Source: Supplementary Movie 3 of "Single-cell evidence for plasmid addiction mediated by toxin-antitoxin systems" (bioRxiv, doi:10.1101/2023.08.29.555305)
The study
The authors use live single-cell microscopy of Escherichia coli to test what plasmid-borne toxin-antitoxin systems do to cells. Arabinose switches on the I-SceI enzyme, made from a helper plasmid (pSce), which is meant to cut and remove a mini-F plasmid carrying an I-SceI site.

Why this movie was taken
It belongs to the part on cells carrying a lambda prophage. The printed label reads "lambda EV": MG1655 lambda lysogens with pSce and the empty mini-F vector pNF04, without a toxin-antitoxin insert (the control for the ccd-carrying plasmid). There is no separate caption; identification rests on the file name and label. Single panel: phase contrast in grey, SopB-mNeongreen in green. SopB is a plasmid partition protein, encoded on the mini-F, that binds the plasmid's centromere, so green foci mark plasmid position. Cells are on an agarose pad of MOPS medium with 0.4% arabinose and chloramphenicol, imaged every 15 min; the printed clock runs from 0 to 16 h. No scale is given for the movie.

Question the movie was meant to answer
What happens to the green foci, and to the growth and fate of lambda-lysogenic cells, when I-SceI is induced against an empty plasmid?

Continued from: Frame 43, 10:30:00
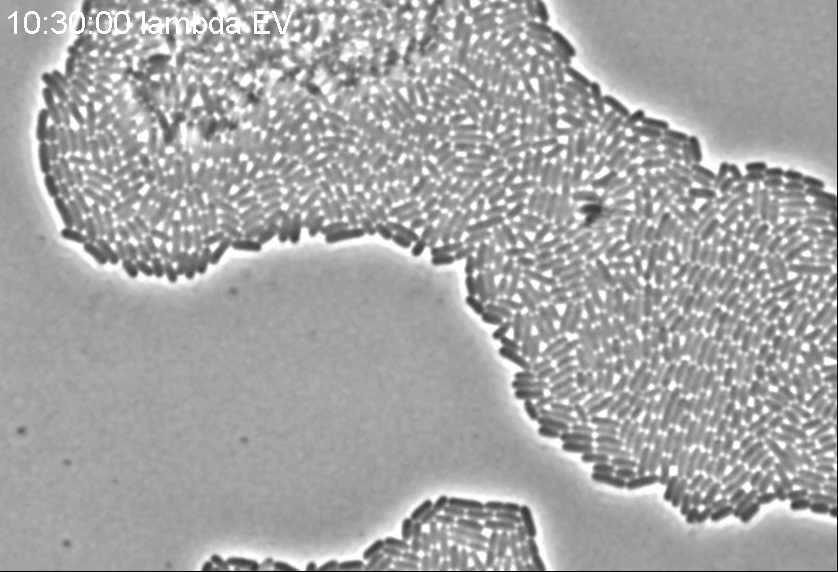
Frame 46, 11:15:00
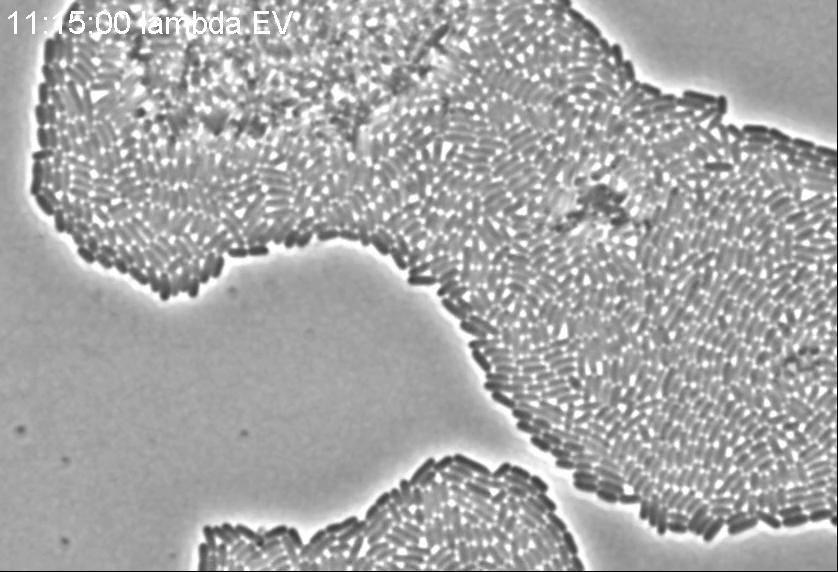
The plasmid-free lysogens now expand the central colony's second layer in earnest. Its knot of dark rods stays compact until 10:45, broadens by 11:00 and sends out several arms by 11:15. This lag followed by rapid spread resembles the larger sheet's layering: once a few cells breach the monolayer, neighbours can probably be squeezed up beside them while lifted cells keep dividing. A separate, fainter group of dark rods deeper in this connected region by 11:15 is probably another lift site. The pale rims around the lifted rods fit phase halos better than lysis.

In-plane growth also continues. Cells fill the concave corner beneath the bridge, leaving a straighter border, and the newly revealed colony advances until only a narrow gap separates it from the sheet. Its flat row of end-to-end rods kinks by 11:15, probably buckling as cells lengthen.

No SopB foci, filaments or clear lysis appear, so the prophage still seems repressed, although the layered areas hide individual cells.

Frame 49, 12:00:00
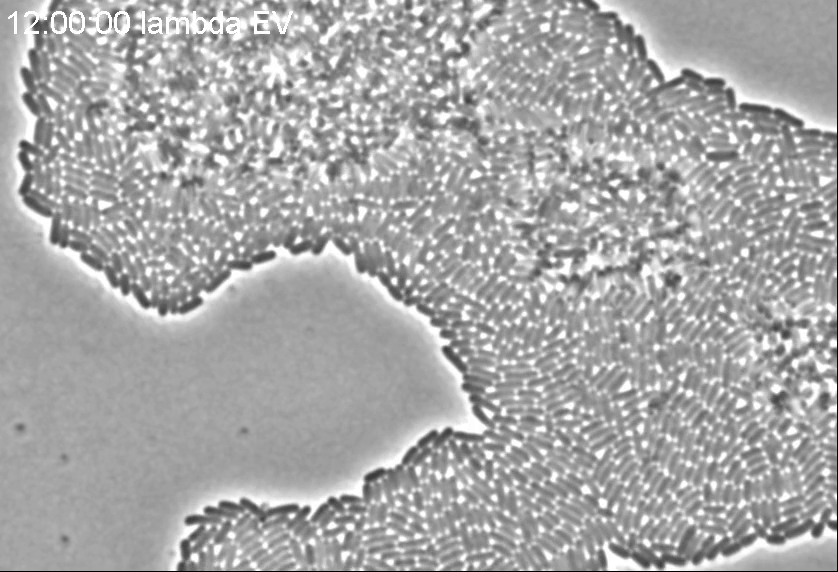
The plasmid-free lysogens now merge with the colony that came into view late, while their second layers spread outward. The narrow gap at 11:15 closes along a short front by 11:30. By 12:00 the junction is many cells wide and the old border rods can hardly be told apart, because cells on both sides have kept growing, turned and packed together.

The central colony's dark knot opens into a broader patch by 11:30, and by 11:45 dark rods lie mostly around a paler, crowded interior. The lifted cells are probably packing into a continuous upper sheet with its own advancing edge; closely packed neighbours' halos lighten the middle, so paleness there is not evidence of lysis. The faint group deeper in this region darkens by 11:30 and becomes a sizeable patch by 12:00, confirming another lift site. The large sheet's band also extends toward the central patch.

No SopB focus, filament or clear lysis appears, so the prophage still seems repressed, though overlap could hide single events.

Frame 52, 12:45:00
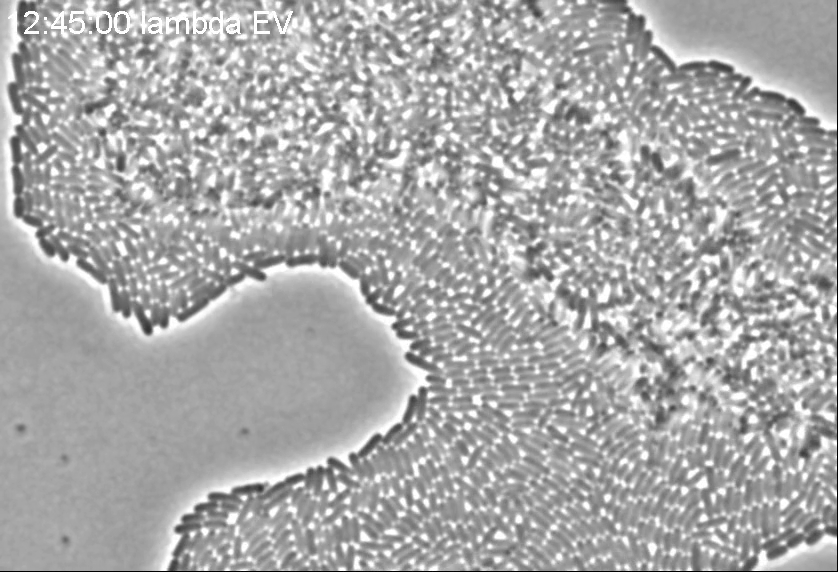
The plasmid-free lysogens now join their separate second layers into one broad band, so much of their growth is going upward as well as outward. By 12:15 lifted rods nearly bridge the large sheet's band and the central patch, and a small dark cluster appears between that patch and the deeper lift site. By 12:30 all these areas are linked, and by 12:45 only small gaps remain. This again outpaces an hour-long doubling, so cells are probably still being squeezed up from the crowded monolayer between patches.

The free edges advance more slowly, apart from the concave corner where the late-appearing colony merged. There rods line up in parallel files pointing into the open bay, and the sharp cleft becomes a blunter end that moves outward. Cells squeezed between two converging fronts can probably relieve pressure only toward the bay, which would align them.

No SopB focus returns, and rods in the visible monolayer remain short and intact, giving no sign of prophage induction; the layered region can no longer be judged cell by cell.

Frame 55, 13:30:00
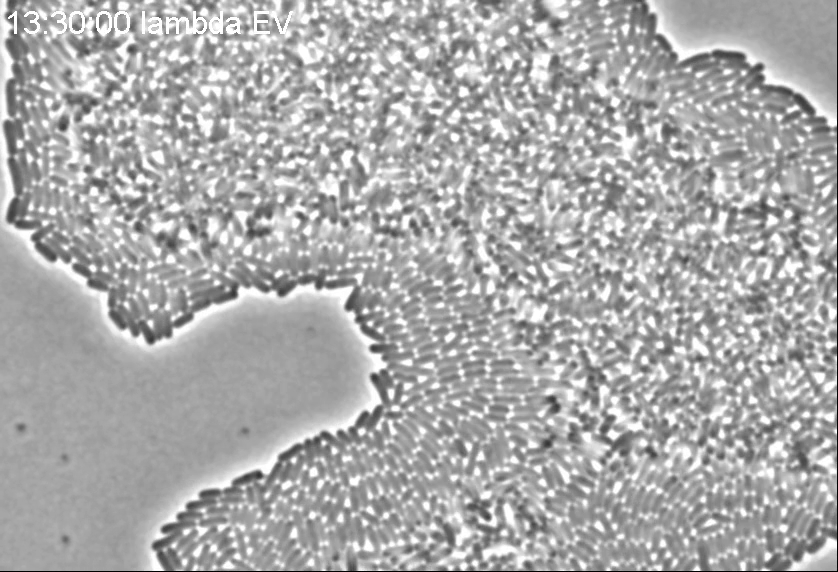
The late-merging colony of plasmid-free lysogens now starts its own second layer, while the older layers close into one nearly continuous upper sheet. A small dark patch appears in the late colony's monolayer at 13:00, becomes a loose cluster by 13:15 and a broader group of dark rods by 13:30. This fits layering once crowding pressure is high enough; its rapid onset again suggests several cells being squeezed up, not one cell's progeny alone. In the older region, lifted cells fill most remaining gaps and spread toward the outer flank, narrowing the single-layer rim.

At the head of the bay, the parallel files keep lengthening and push the border outward by roughly two cell lengths, farther than the outer flank. Two rods lie across the file ends at 13:00, and by 13:15 rods there are splayed, probably because pressure from both fronts turns cells at the free edge.

No SopB focus returns, and visible monolayer cells remain short and intact, so the prophage still appears repressed where single cells can be judged.

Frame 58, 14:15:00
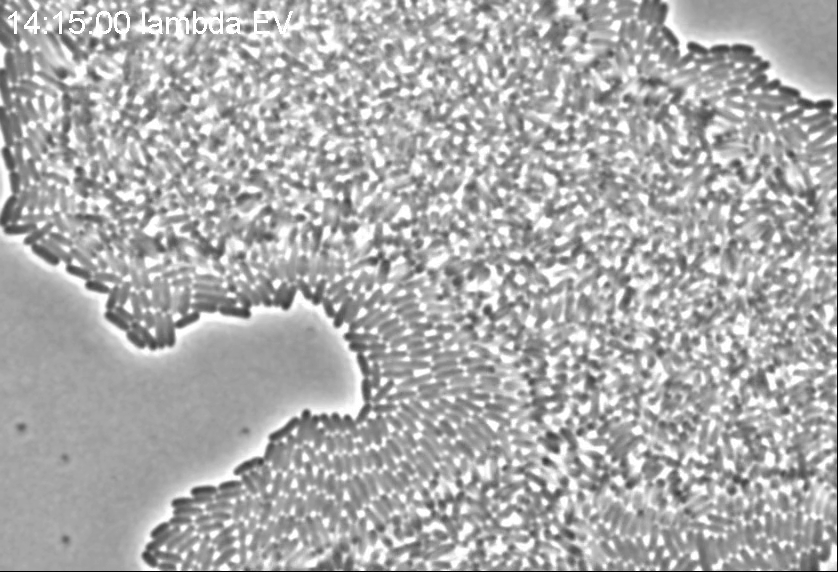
The plasmid-free lysogens keep thickening as well as spreading, and the late colony's second layer now reaches the older upper sheet. Its loose cluster opens into a ring of dark rods around a paler centre by 13:45, as the central colony's patch did earlier. By 14:15 it is a broad patch with only a narrow, broken gap to the older layer. Lifted cells also enter the single-layer rim at the far outer flank and press toward the head of the bay.

At the bay, in-plane growth pushes the border outward slightly while edge cells reorient. One rod at the head swings parallel to the border by 13:45, and two lie end to end there by 14:15, probably after division. Along the adjoining margin, rods that lay flat tilt to point into the bay by 14:00, leaving a small notch; lengthening neighbours probably buckled that chain.

No SopB focus returns, and visible monolayer cells remain short and intact, so prophage induction is still not evident.

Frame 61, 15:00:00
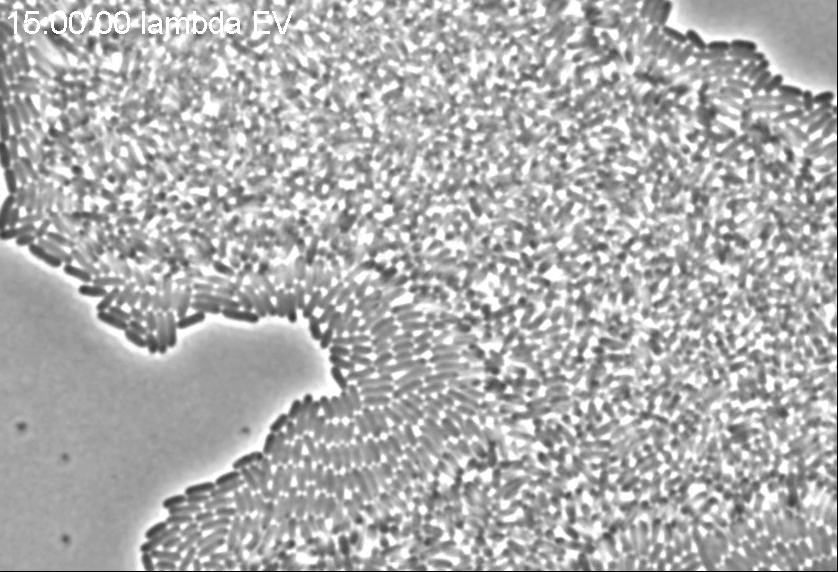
The plasmid-free lysogens now close most of the gap between the late colony's second layer and the older one. By 14:45 lifted rods occupy much of the broken strip, and by 15:00 the upper sheet is almost continuous; it has also spread over much of the remaining monolayer on the late colony's far side. Converging upper layers probably gain cells both by division and by squeezing from below.

The head of the bay advances by about a cell length and narrows, while the outer flanks barely move. Files of rods there still point outward, and neighbours fill the small notch on the adjoining margin. Growth pressure from both sides probably focuses there. Elsewhere some growth still goes upward, but rearrangement between frames is now declining in the layered region as well as in the monolayer, so growth is probably beginning to slow as nutrients or oxygen run short.

No SopB focus returns, and visible monolayer rods stay short and intact. Larger pale patches in the oldest layered region could be packing gaps or a third, defocused layer; isolated lysis there cannot be excluded.

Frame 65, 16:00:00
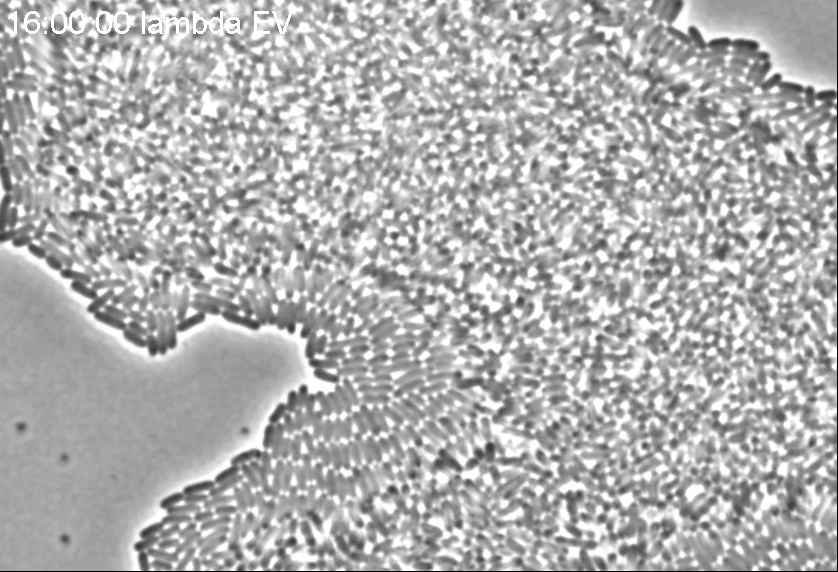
The plasmid-free lysogens are now slowing almost to a halt across the whole field. Until 15:30, pressure still pushes the head of the bay outward by most of a cell length and swings one edge rod outward, opening a small pocket beside the adjoining file. From then to 16:00 the same rods and gaps stay recognizable with little displacement in the monolayer, at the outer margins and in the layered interior alike, although hourly doubling would have added about 40% more cell mass. A few dark rods still extend from the upper layer over the monolayer, but the near-still interior argues against much of the missing growth simply going upward. The slowing has built up gradually over more than an hour, which fits nutrient or oxygen limitation in a dense colony better than a sudden event such as mass lysis.

No SopB focus returns, and visible monolayer rods remain short and intact. In the lineages followed from the start, I-SceI induction was therefore followed by rapid, lasting mini-F loss and many generations of growth, without evident prophage induction. Rare lysis hidden within the layers, or transient SOS too weak to trigger lambda, cannot be excluded.

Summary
The mini-F persists in these lambda lysogens through partition: SopB gathers on the plasmid's centromere, and SopA is known to distribute the copies. At 00:00 all five cells hold about two or three SopB foci. With arabinose, foci vanish in one cell by 00:45, in four by 01:15 and in the last lineage by 02:30. Loss without division, in at least the first cell and the last lineage, favours I-SceI cutting, probably followed by RecBCD degradation, over failed inheritance. In one lineage SopB disperses into a haze that fades by 03:00, faster than growth alone could dilute it.

The cells keep dividing, and their overall doubling time shortens from about 1.4 h in the first hours to about one hour by 06:00. Microcolonies fuse between 05:45 and 08:15 as growing rods push and align. Crowding tips a first cell out of plane by 07:30 and lifts rods over their neighbours from 08:00, building a second layer that is nearly continuous by 15:00. Growth slows gradually over the last two hours and is almost halted across the field by 16:00, probably from nutrient or oxygen limitation. No focus returns, and no lysis or filamentation is visible where single cells can be judged.

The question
The movie answers this clearly for the foci and partly for prophage fate. All SopB foci disappear between 00:45 and 02:30 and stay absent to 16:00, while the founders' descendants grow and divide as short, intact rods (06:00, 08:45). Cutting and losing an empty plasmid therefore causes no evident growth arrest, filamentation or lytic induction in these lineages. The matching *ccdAB* lysogen movie shows what induction looks like: from about 03:15 cells filament and break into granular debris, which is never seen here.

The limits are the five founders, foci as an indirect report of plasmid loss, no uninduced comparison, and layers that hide single cells (12:00, 16:00). Neither SOS nor lambda activity is measured, so weak SOS or rare lysis remains possible.

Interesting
Plasmid loss is asynchronous but can be abrupt: one cell drops from about three foci to none within 15 min, while another lineage keeps foci until after 02:15. I-SceI level may vary, with cutting outpacing replication once a threshold is passed. The timing is clear, the cause uncertain. A fluorescent I-SceI fusion and faster imaging would test it.

The lineage that lost its foci first lags. From 03:15 to 04:30 its area doubles in about 2 h against 1 to 1.4 h in the other four, leaving about six cells at 05:00 against 10 to 13 in three others. It then largely recovers, growing 1.7-fold in the next hour against 1.9- to 2.1-fold in the larger microcolonies fully in view. This could be transient SOS after cutting or simple variation; confidence in a link to cutting is low. A SOS reporter, an uncut plasmid and *recA* mutants would separate these.

Second layers start at several separate sites, then spread faster than hourly doubling allows, so cells are probably squeezed up from below (moderate confidence). In other *E. coli* colonies under agarose, mechanical compression is enough to explain this escape (PMC4208374). Some patches become dark rings around paler centres, perhaps upper sheets with advancing edges. Confocal stacks with lineage tracking and varied agarose stiffness would test both.

